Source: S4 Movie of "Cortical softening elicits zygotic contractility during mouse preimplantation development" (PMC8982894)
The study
The authors film mouse embryos and isolated blastomeres during the cleavage stages, looking for periodic cortical waves of contraction, and test whether cell size and the mechanics of the cell surface affect them.

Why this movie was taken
It is part of a test of cell size. Isolated 2-cell stage blastomeres were treated with Cytochalasin D (an actin inhibitor), then aspirated into a narrow pipette to clip some into two pieces. Imaging began after at least about 1 h of recovery. Three labelled panels: left, Mechanical Control (treated and aspirated but not fragmented); middle, Fragmented Cell (the piece keeping the nucleus); right, Enucleated Cell (the piece without nucleus). Transmitted-light (phase contrast) images, no fluorescent marker. Arrows are a subset of particle image velocimetry (PIV) vectors, showing movement between two consecutive images: magenta upward, green downward. One image every 5 s, clock from 0 to 585 s. Scale bar 20 µm. Mouse strain is not given for this movie.

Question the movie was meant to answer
Do blastomeres of different size, with or without a nucleus, show periodic surface movements, and if so with what period?

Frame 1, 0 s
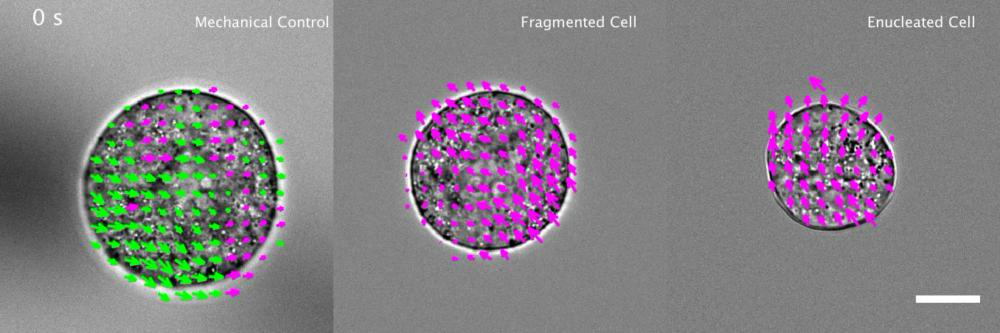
These are single mouse blastomeres from the 2-cell stage, each a large sphere of granular cytoplasm enclosed by a thin actomyosin cortex under the plasma membrane. Myosin II pulling on actin gives this cortex its tension and keeps an isolated cell round. In other work, pulsed actomyosin contraction acts during compaction of the 8-cell mouse embryo [PMC7043108], and in frog and starfish cells feedback between Rho and actin makes the cortex excitable, so that waves of Rho and actin travel through it [PMC9206115]. Clipping after actin inhibition asks whether such a rhythm depends on cell size or on a nucleus.

All three cells are smooth-edged, without blebs or a cleavage furrow, consistent with a sealed surface under tension after recovery. The control is about 61 µm across, the nucleated fragment 50 and the enucleated piece 40, so the smallest has roughly a third of the control's volume. The enucleated piece is already slightly angular, about 0.6 µm off a circle, while the two nucleated cells are rounder. The smoother central area in the control is probably its nucleus.

Cytoplasm and surface move largely together: mostly sideways in the control, more strongly on one side, and nearly all one way in both fragments. The arrows greatly exaggerate this, and one interval cannot separate contraction from drift or rotation; a wave would require local movements that reverse repeatedly.

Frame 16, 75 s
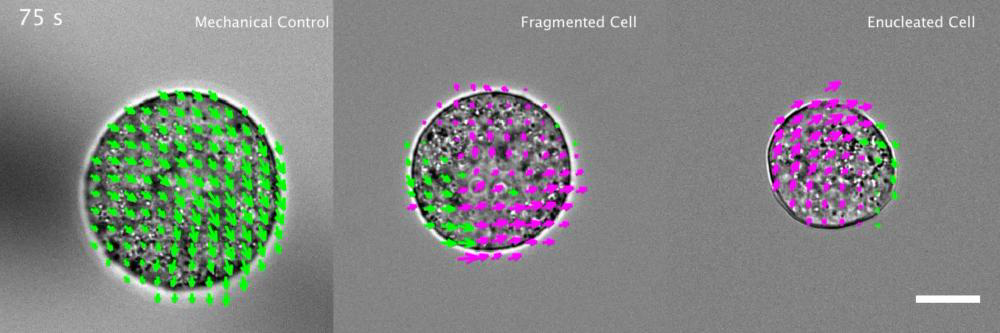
All three cells keep shifting direction, but the control's movement is now mainly a slow turn with drift added. Nearly everything moves one way at 20-25 s and reverses by 30 s. At 50-60 s one flank is almost still while the flow passes over the adjacent pole and along the opposite flank, and at 75 s that sweep is broader. Tracking its granules shows the whole cell turning by about 0.7° between 50 and 75 s, which with a shift of the cell accounts for most of this pattern. A contracting stretch of actomyosin squeezing the nearly incompressible cytoplasm could add to it, but movement is only about 0.1 µm per 10 s, and little remains once turn and drift are removed.

The nucleated fragment also reverses, and by 75 s moves mainly on one side. The enucleated piece changes direction repeatedly while keeping the slightly angular outline it had at the start, so its contents stay mobile without a nucleus but without visible reshaping. Small round bodies in the clear centre of the control and nucleated fragment, probably nucleolar, support their having nuclei. These reversals over 75 s do not establish a period.

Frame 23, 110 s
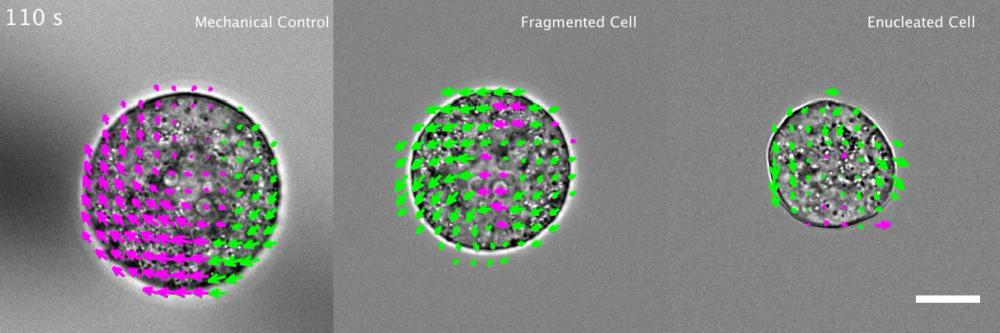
The control is still turning slowly, and this explains the movement that seems to pass around its margin. At 90 s one flank and the adjacent pole move, at 100 s the opposite pole and that flank, and at 110 s the first pole and the far flank, all in the same rotational sense. Its granules turn together by about 1° between 75 and 110 s. The nucleolar bodies barely change place, but they lie near the centre, where so small a turn hardly shifts them. A wave of contraction travelling around the cortex could look similar, but is not needed; shifts of the whole cell move the quiet side from one image to the next. The picture changes only every 10 s, each image being shown twice, so timing is coarse.

The nucleated fragment moves almost as a unit, one way at 80-90 s and back by 100 s, so drift is harder to exclude. The enucleated piece makes a strong one-way shift at 100 s, and its interior nearly stops by 110 s. Its outline is angular, narrower at one pole, but hardly differs from the start, so it looks like a standing shape rather than a contraction. No period is established yet.

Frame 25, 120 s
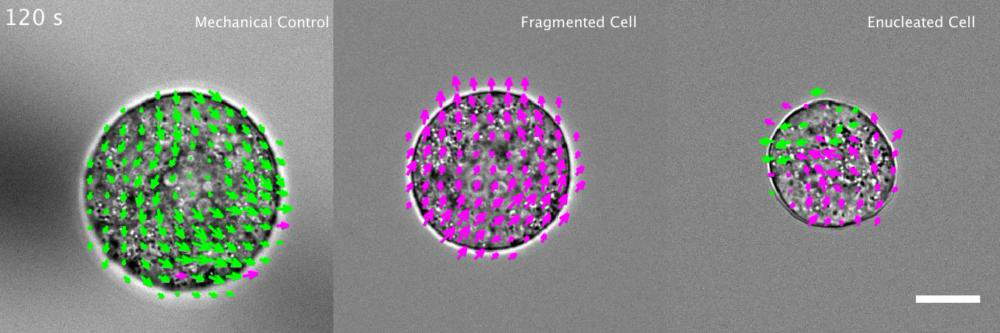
The control's slow turn has stopped and begins to reverse. At 110 s its cytoplasm sweeps along one pole and up a flank; by 120 s it runs down through the cell and back along that pole toward the opposite flank. Movement is weakest around the nucleus, as expected where a turning cell pivots, so this does not show cytoplasm shearing past an anchored nucleus. Once turn and shift are taken out, what is left is no larger than the measuring error. A relaxing patch of cortex could drive the contents back, but is only a guess here.

The nucleated fragment also changes direction, but all of it moves almost together, so a small displacement of the whole cell still explains it as well as contraction does.

The enucleated piece, nearly still at 110 s, is active again: one flank moves outward while part of the opposite margin moves the other way. Uneven cortical tension could do this, but its outline keeps the same shape, so no deformation is established. The quiet moment was a pause, though with a fresh image only every 10 s its length is uncertain; a period still needs more cycles.

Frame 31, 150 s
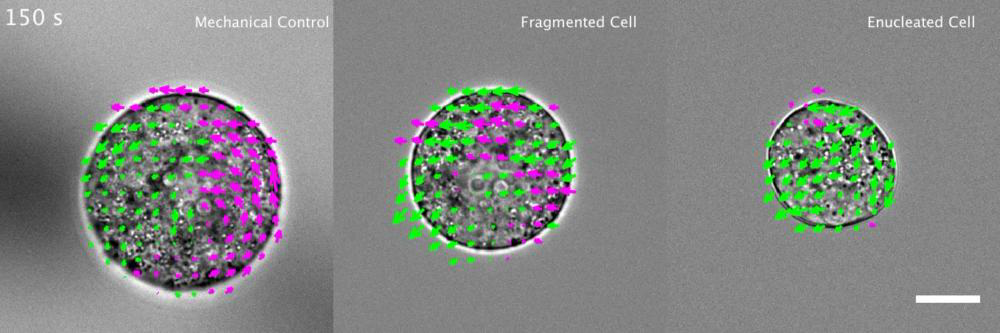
The nucleated fragment moves unevenly, its active side changing from image to image. At 130 s its cytoplasm moves toward one flank while the opposite margin hardly moves; by 140 s the quiet and active sides have swapped, and by 150 s most of it heads back. The fragment turns by about 0.4° in this interval, and a turn combined with drift leaves one side still, so most of this needs no local contraction. Cortical tension rising and falling in places may contribute a little: after turn and drift are removed, a movement slightly above the measuring error remains.

The control runs toward one flank at 130 s, then shifts almost uniformly the other way at 140 s, which could be drift. At 150 s its movement curves up that far flank and over the pole, while the nucleolar bodies barely travel. The enucleated piece also redirects, its outline essentially unchanged.

Flips from one image to the next are as fast as 10 s sampling can show and mostly involve the whole cell. They need not be cortical contractions and cannot simply be counted as cycles.

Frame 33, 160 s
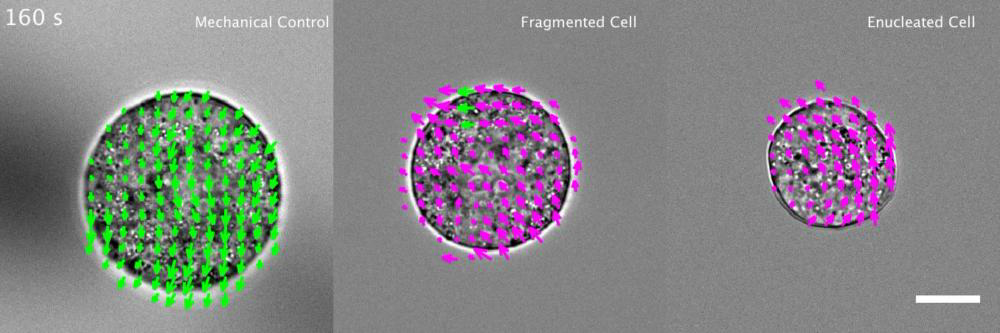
All three cells redirect again, but the movement is now more uniform within each one, so this interval says less about local contraction. In the control, the curved sweep seen at 150 s gives way to one-way movement through the whole cell, nucleus included, so the weak movement around the nucleus at 120 s was not a lasting feature. Movement is faster toward the leading pole and slower on part of the opposite side. That could mean slight stretching by uneven cortical tension, but a small displacement of the whole cell probably contributes most.

In the nucleated fragment, the flank that was shifting outward at 150 s is almost still, while the adjacent pole and the opposite flank keep moving. The enucleated piece reverses too, fastest along one flank and slowest on the other, as uneven cortical tension or slight rocking would produce. Its surface therefore stays mobile without a nucleus. The image repeats at 150/155 s, so the timing of these reversals remains coarse, and no period is established.

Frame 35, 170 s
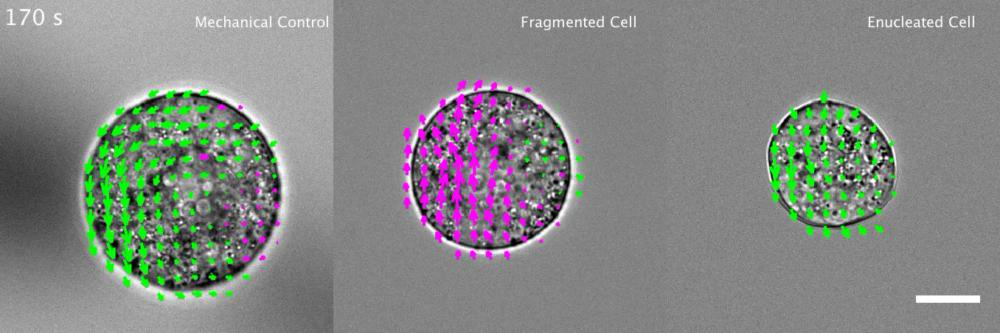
All three cells now carry their contents along one flank while the opposite side is almost still, as slight turning plus drift would produce. In the control, the uniform movement at 160 s becomes an arc by 170 s, running over one pole, down a flank and around the opposite pole, with a faint return on the far side and little motion around the nucleus. Its granules turn together here, in the opposite sense to the turn at 50-110 s. Circulation squeezed up by a local contraction could look like this, but rotation is the simpler reading. The nucleated fragment's one-sided shear is equally ambiguous.

The enucleated piece also reverses. It has been turning slowly, by about 0.9° since 120 s, and that turn with a small shift would leave one flank moving and the other still. Its outline is angular, flattened beside one pole, but it was just as angular at 0 s. This standing shape probably reflects a lasting difference in the cortex or in the contents beneath it, perhaps left by clipping, rather than a contraction under way. With a new image only every 10 s, the timing stays coarse.

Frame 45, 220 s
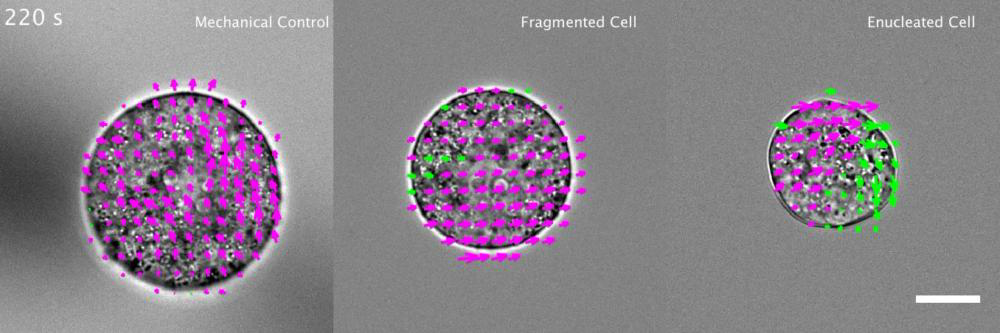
The enucleated piece keeps turning slowly, which accounts for much of its apparent shear. At 190-195 s its opposite flanks move in opposite directions, by 205-210 s movement persists mainly along one flank, and at 220 s a strong sweep crosses the pole and turns back down that flank. Its granules have turned together by about 0.8° since 170 s, while its angular outline is unchanged. Its contents stay mobile without a nucleus, but this is not evidence of cortical deformation.

The control shifts almost as a whole at 180 s, nearly stops by 195 s, then moves along one flank at 205 s and back at 210 s. By 220 s the opposite flank is fastest. Its nucleolar bodies end almost where they began, so these are back-and-forth movements with little net drift.

The nucleated fragment's flanks move oppositely at 180 s, as slight turning would produce. Its shape has nevertheless changed slowly: it was slightly elongated during the first 100 s, by about 0.4 µm, and is rounder by 200 s, about 0.2 µm. Rotation cannot round a cell, so cortical tension has probably evened out, although a small change of focus could contribute. This is one slow relaxation, not a cycle, and no period is established.

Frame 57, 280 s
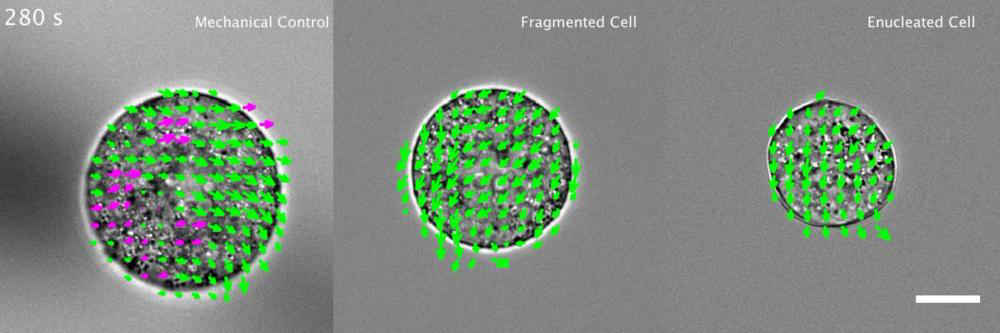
The enucleated piece now changes direction gradually instead of flipping back and forth. After reversing between 230 and 240 s, its cytoplasm moves toward one pole, veers toward the adjacent flank by 260-270 s, then heads for the opposite pole at 280 s. A contraction travelling around the cortex could steer the contents this way without a nucleus, as could a slow wobble of the whole piece, which is the simpler reading because the outline does not change.

In the control, the most active region moves from one flank and pole at 230 s, across the opposite pole at 250 s, to the far flank at 260 s. A weaker sweep near the first pole follows at 270 s, and the first flank is active again at 280 s. The cell turns as one body here, by about 0.7° between 220 and 240 s and a further 0.5° by 280 s, in the same sense as at 50-110 s, so much of this apparent circuit is turning plus drift. Circulating tension is possible but not shown, and one circuit is not a period.

The nucleated fragment heads mainly one way from 240 to 270 s, then reverses. Its oppositely moving flanks at 260 s again suggest slight turning.

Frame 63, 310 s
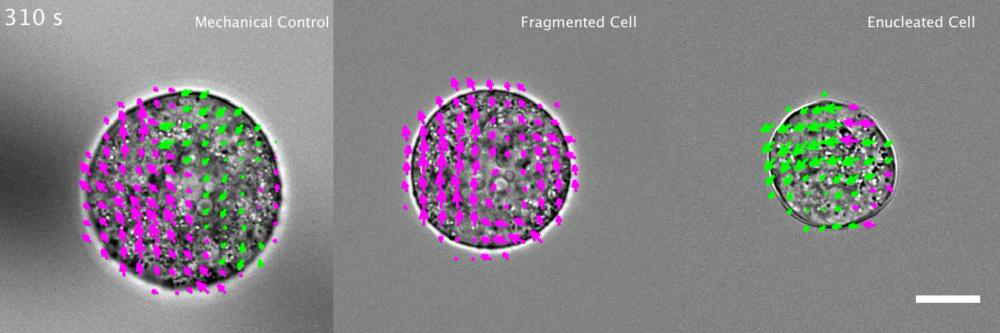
The control's cytoplasm briefly moves in a way that neither drift nor rotation alone explains. After heading toward one flank at 280 s, at 290 s it runs along both flanks toward the same pole, while contents near that pole on one side turn outward. Rotation would send the flanks opposite ways, and after turn and shift are removed about 0.1 µm of local movement remains, twice the limit of error, so uneven cortical tension is probably reshaping the flow. A shift of the whole cell toward that pole then follows. By 300 s movement is strongest around the opposite pole and up the first flank, with little around the nucleus; by 310 s the far flank leads. This is not the orderly circuit seen up to 280 s.

The nucleated fragment moves fastest along one flank at 300 s, then reverses with the other flank fastest at 310 s; rocking plus drift could do this.

The enucleated piece veers, shifts almost uniformly at 300 s, then at 310 s one half sweeps sideways while the other barely moves. Its outline is as angular as before, so this is movement of the contents or a slight turn rather than a new pull on the cortex. No period is established.

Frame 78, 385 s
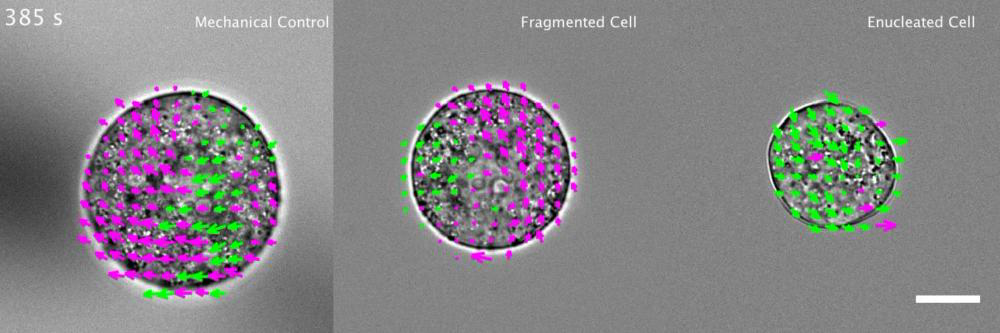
The control alternates between whole-cell shifts and local shear. At 320 s its cytoplasm streams along one flank while the other barely moves, but at 350 s nearly everything, nucleus included, moves one way and at 370 s the other. Those uniform phases could be small displacements of the cell. At 360 s one pole region moves fastest toward one flank, and at 385 s that region sweeps back while the opposite pole is quiet; local contraction and relaxation could do this, as could rocking plus drift.

The nucleated fragment swaps uniform shifts (335, 370 s) for oppositely moving flanks (350, 385 s). Rocking plus drift covers most of this, but near 370-380 s a local movement of about 0.1 µm remains, so slight uneven tension is possible.

The enucleated piece moves toward one pole at 335 s, is nearly quiet with diverging margins at 370 s, and moves toward one side by 385 s. Its outline is angular throughout, hardly different from the first image, so its contents are moving inside a nearly fixed shape. That fits a small body shifting and turning better than a cortex that repeatedly pulls in and relaxes, though contractions too small to show in the outline remain possible.

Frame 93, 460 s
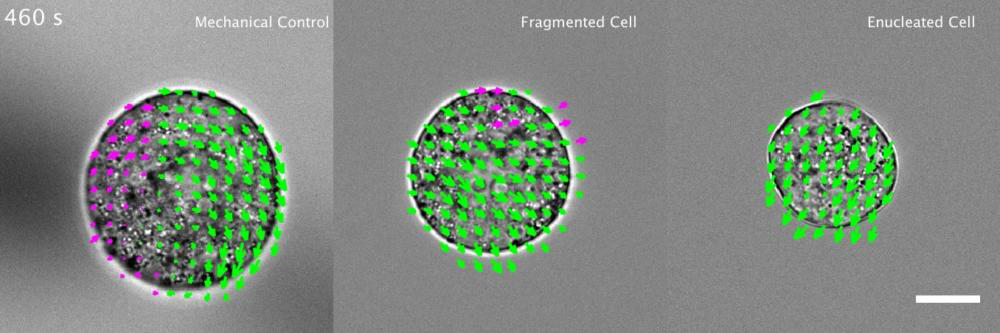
The control's cytoplasm now shears from one flank to the other, probably as cortical tension shifts, though slight turning plus drift would do much the same. It moves almost uniformly one way at 400 s and the opposite way at 410 s. At 420 s one flank leads, by 435 s a pole region does, at 450 s the first flank leads again, and at 460 s the opposite flank sweeps the other way while the first nearly stops. Net drift stays within about half a micrometre. Some local movement near 400-420 s, about 0.1 µm, exceeds what turn and drift explain.

The nucleated fragment stays nearly round and shears in opposite senses at 410 and 435 s, with uniform shifts at 420 and 460 s, so rocking remains sufficient.

The enucleated piece alternates direction: one way at 400 s, back at 410-420 s, forward at 435-450 s and back at 460 s. This 40-50 s alternation without a nucleus could be rhythmic cortical activity. However, the movement is mostly whole-cell and the outline keeps its shape, so it does not show deformation, and two swings do not establish a period.

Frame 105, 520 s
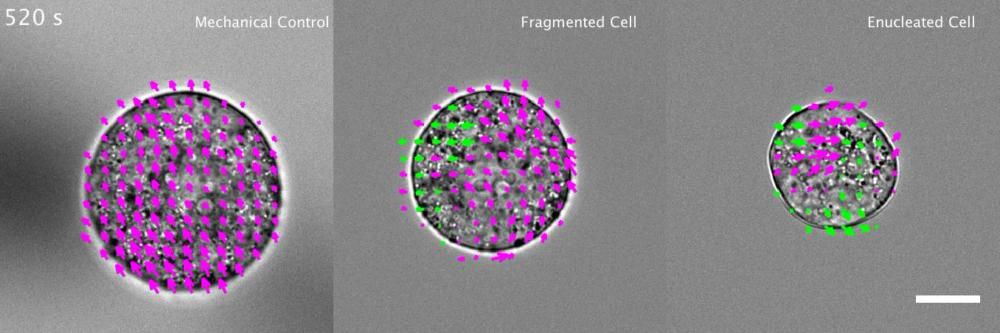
The control's cytoplasm is probably being redirected by uneven cortical tension, between phases that look like shifts of the whole cell. It moves nearly uniformly at 470 s, slows by 480 s, then at 490 s rises along one flank and descends the other. After another uniform shift at 500 s, both poles move the same way at 510 s while the nuclear region is almost still. Neither rigid turning nor drift alone predicts that, though it is brief and may include tracking noise. By 520 s the whole cell reverses.

The nucleated fragment stays round. One flank streams at 470 s, the other at 480 s, and its contents arc over a pole at 490 s, so rocking plus drift remains sufficient.

The enucleated piece does not continue the 40-50 s alternation I suggested at 460 s: it veers at 470 s, sweeps mainly along one flank at 490 s and weakens by 500-510 s. At 520 s opposite regions diverge, so activity resumes without a nucleus, but its rhythm remains unproven.

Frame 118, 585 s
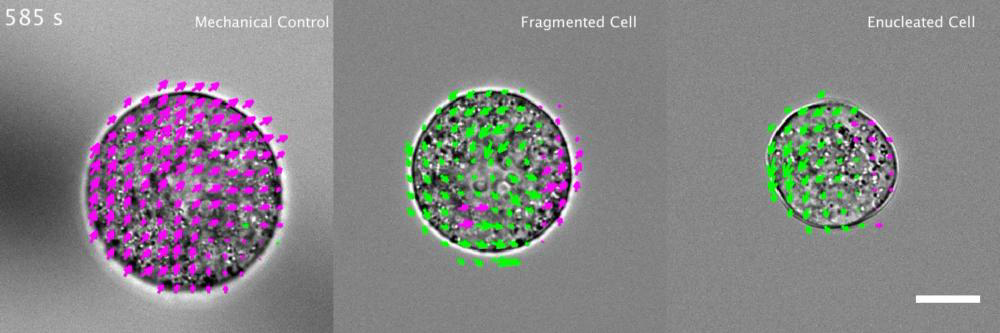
All three cells remain mobile to the end of the recording, so surface and cytoplasmic movement lasts nearly 10 min across this size range and without a nucleus. In the control, the half near one pole moves fastest at 530 s, then one flank streams back at 540 s while the far side is nearly still. After an almost uniform shift at 565 s, motion is concentrated near the opposite flank at 575 s; by 585 s that region is quiet while the rest reverses. Cortical tension probably shifts between regions, with small whole-cell displacements added.

The nucleated fragment ends with its opposite flanks and poles moving in opposite senses, as slight turning would produce. The enucleated piece does the same across its flanks at 575 s, then only one flank leads; with little outline change, rocking could explain this.

No cell shows a cycle regular enough to read off by eye. Frequency analysis of tracked displacements over the whole recording finds no period above chance in the control or nucleated fragment, and only a weak tendency near 95-100 s in the enucleated piece. Turning and shifting as one body make up 70-80% of the movement, so any wave is small here. A size effect would need more cells.

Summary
An isolated 2-cell blastomere is a sphere of granular cytoplasm under an actomyosin cortex. Local contraction should pull the surface inward, displace cytoplasm elsewhere and reverse on relaxation. The control is about 61 µm across, the nucleated fragment 50 and the enucleated piece 40. None blebs or cleaves during the recording.

Throughout, their contents move, pause and reverse, but by only about 0.1 µm per 10 s, far less than the arrows suggest. Some 70-80% of this is each cell shifting and turning as one body: the control turns about 1.8° between 50 and 110 s and about 3° in all, and both fragments about 3° the other way. Local movement beyond turn and drift is brief and small, clearest in the control near 290 and 510 s. The nucleated fragment slowly becomes rounder by about 200 s. The enucleated piece is slightly angular from 0 s and stays so. All three still move at 585 s. Neither tension nor myosin was measured, so contraction is inferred.

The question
Partly. Surface and cytoplasmic movement continues in all three cells, so neither full size nor a nucleus is needed for motility over nearly 10 min (120, 220, 385, 585 s). Cortical deformation is weakly supported: local flow in the control (290, 510 s), slow rounding of the nucleated fragment, and no repeated shape change in the enucleated piece.

No period can be read by eye. Frequency analysis finds nothing above chance in the control or nucleated fragment. The enucleated piece has a weak peak near 95-100 s, which would come up by chance about 2-4% of the time in one cell; its 40-50 s swings at 400-460 s did not continue. The same analysis finds a clear repeat near 140 s in an intact 2-cell-stage blastomere from the same study, so a strong rhythm would have shown. Waves may be weaker here, perhaps after Cytochalasin D, or hidden by whole-cell motion, and a fresh image only every 10 s limits fast rhythms. One cell per condition cannot test a size effect.

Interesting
1. The enucleated piece keeps a nearly fixed angular outline, about 0.6 µm off a circle, whereas a uniform cortex under tension should round it up. Clipping may have left a lasting stiff or weak patch, or dense contents may press on one side. Confidence is high for the persistent shape, low for its cause. Labelled actin and myosin, with the cut site marked, would separate these.

2. Repeated movement mixes the cytoplasm little. After turn and shift are removed, contents are displaced by only about 0.2-0.4 µm between the start and end, and coarse granules stay on the same side of the enucleated piece. A cytoskeletal network may hold organelles, or reversing flow may cancel out. Confidence is high for the little mixing, low for its cause. Injected beads with and without actin or microtubule inhibition would test this.

3. The control's nuclear region is sometimes nearly still while cytoplasm moves (120, 510 s), though not at 160 s. At 120 s it lies near the centre of a turn, which is enough to explain it; at 510 s both poles move the same way, so local flow is likelier. Confidence is low. Labelled nuclei and cortex in three dimensions, before and after microtubule depolymerization, could distinguish these.

